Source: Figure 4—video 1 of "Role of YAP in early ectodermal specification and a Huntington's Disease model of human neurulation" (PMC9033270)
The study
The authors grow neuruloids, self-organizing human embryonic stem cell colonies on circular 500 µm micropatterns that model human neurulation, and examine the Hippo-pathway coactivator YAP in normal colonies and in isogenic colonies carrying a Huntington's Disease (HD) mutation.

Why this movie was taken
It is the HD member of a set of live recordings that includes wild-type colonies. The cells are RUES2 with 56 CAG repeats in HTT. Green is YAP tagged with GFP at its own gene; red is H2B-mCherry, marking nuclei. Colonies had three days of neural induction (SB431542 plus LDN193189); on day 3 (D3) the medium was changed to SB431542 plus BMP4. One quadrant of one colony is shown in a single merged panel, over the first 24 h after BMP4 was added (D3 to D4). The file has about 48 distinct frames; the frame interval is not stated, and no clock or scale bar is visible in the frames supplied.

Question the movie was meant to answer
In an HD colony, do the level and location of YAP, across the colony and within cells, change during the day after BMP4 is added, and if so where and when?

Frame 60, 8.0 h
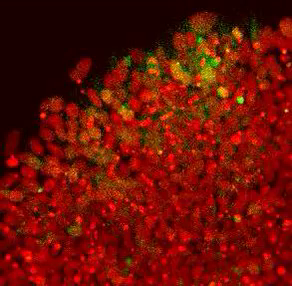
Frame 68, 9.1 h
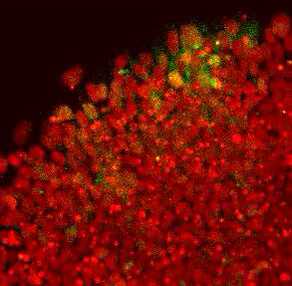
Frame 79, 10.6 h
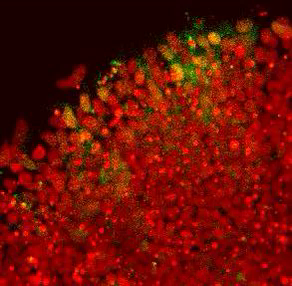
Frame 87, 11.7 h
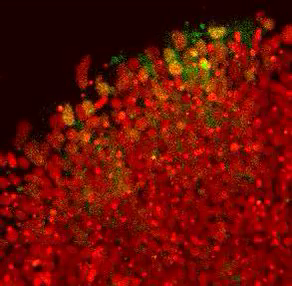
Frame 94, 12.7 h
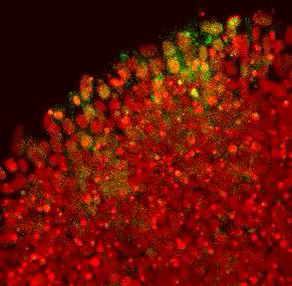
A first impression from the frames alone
The edge rise seems to grow from separate foci that later join, not from a uniform rim response. Seen: after the original patch, a second group of YAP-positive nuclei emerges toward the far flank from about 8-12 h. Cells on the other side of the patch follow by about 15 h. The stretch between patch and far flank fills last, yet is the richest edge by 24.0 h. Inference: if every edge cell read the same BMP dose and edge geometry, the rim should rise together. Separated foci followed by infilling suggest local amplification, neighbour-to-neighbour coupling (mechanical or by secreted YAP targets) or clonal inheritance of YAP level.

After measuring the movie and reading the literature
Colony edge brightens in patches before evening out
In one Huntington's-mutant colony, the growth regulator YAP rises unevenly along the edge after BMP4, with a second patch leading and a dimmer stretch catching up by 24 hours, but the pattern is no patchier than independently varying cells could give and does not show one cell recruiting the next.

The tests that would show cells recruiting neighbours either came out weak or cannot be run. There is no perturbation along the rim, no clonal label, and one colony per condition.

What is seen is simpler. After BMP4, rim YAP roughly quadruples over a day while the nuclear marker stays steady. It does not rise evenly. One patch is bright from the start. A flank group, about five nuclei per frame, exceeds the stretch beside it in 2 of 16 frames before 8.5 h and in 11 of the next 12 (visible). The stretch between is dimmer than both sides in 14 of 15 frames from 14.5 to 21.5 h and level with them at the end. Two details fail: the stretch does not fill last, and its being richest at 24 h rests on four nuclei, within error of its neighbours.

Does this mean separate foci? The gap is far deeper than a smooth rim with noise would give. But shuffling blocks of one or two cells along the rim gives gaps as deep by chance 8% of the time here, 12% in wild type and 54% with TRULI. So cells differ; that bright ones cluster into foci is not shown by this test. Against that, adjacent nuclei are more alike than shuffled ones in wild type and, late, in HD, after removing the smooth trend; blur and repeated cells inflate it.

Does it spread? Positions near bright peaks rise first and distant ones last in HD (p=0.034, corrected for choosing peaks), but not on the arc between the peaks (p=0.25), nor significantly in the two other quadrants. A fast front would have been detected; a slow one only about 60% of the time. Two earlier coupling tests had no power and are discarded.

The best reading, at about 0.6, is a ring-wide rise by unequal cells. In HD one shared time course explains 82% of the variance and brighter starts cross a threshold sooner, but this fits WT and TRULI less well, and the flank group began dimmer than the cells it overtook. So starting level is only part of it.

The paper reports the edge rise, its BMP4 dependence and sporadic nuclear YAP, measured by radius. Its images show patchy rims and variable reporter cells without comment. Edge-first differentiation and Nodal relay are known; the order along one HD rim is all that is new. Whole-colony movies with sparse clonal labels and a BMP reporter would decide.

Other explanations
(1) Spread or relay by neighbour coupling, about 0.12. Needs a front and a perturbation. Front test: late-minus-early distance correlation in HD 0.54 vs selection-corrected null 0.00±0.29, p=0.034, but p=0.25 on the arc between the peaks, where joining should show. At 6.5-14 h, bins near peaks rise by 17 against 8 at 25-60 px, which favours spread; from 10.5-18 h the rises are equal (20 vs 17, 24 vs 24, 32 vs 34), which does not. Simulated fronts: 8 px/h power 1.0, 4 px/h power 0.62, so a slow front stays open. Perturbation: none in the paper's movies along the arc. (2) Clonal or long-lived cell state, about 0.15: compatible with few-cell groups; not testable, no sparse labels and lineages not traced. (3) Movement or surfacing of bright cells, about 0.1 as main cause: nuclei shift and red debris leaves the stretch; identities uncertain. (4) Focus or display artefact, under 0.05 as whole cause: red steady by arc window; but black-level clipping hides low YAP and exaggerates onset.

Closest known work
PMC9033270 (source, opened): edge rise and sporadic nuclear YAP in the same movies; nothing along the arc. PMC4585749 (opened, passages), nearest outside paper on edges: hESC colony edge cells differentiate first and form a constant-width band with distinct mechanics; no YAP imaging or order along the rim in the passages read. PMC8789905 (opened, passages): Nodal spreads by relay inward in human gastruloids; different molecule and direction, and SB431542 blocks Nodal receptors here (established knowledge). PMC8854406 (abstract only): KIRREL1 knockout raises YAP in neighbouring cells. PMC6822778, PMC6234031 (abstracts only): BMP4 micropattern heterogeneity and SMAD reporters. What is left as new: only a description of the order of YAP rise along one HD rim. Searches found no such map.

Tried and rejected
Neighbour-level regression: coefficient 0.48, p<0.001 against shuffled bins, but a no-coupling null gives 0.60±0.21 and simulated spread had zero power; discarded. Delay test on normalised half-rise times: power 0.05-0.07 for 2-6 h delays, as a delayed accelerating rise normalises to the same shape; discarded. Distance-from-focus test p=0.016 with hand-picked foci; replaced by the selection-corrected p=0.034. My earlier statement that the gap alone proves persistent foci was withdrawn after cell-block shuffling (p=0.08). Flank group as the end of an earlier deep YAP domain: r=0.32, p=0.07 in HD, -0.04 in WT and -0.25 in TRULI; not claimed. Using TRULI patchiness against LATS-dependent coupling: withdrawn, since the TRULI gap does not beat chance.

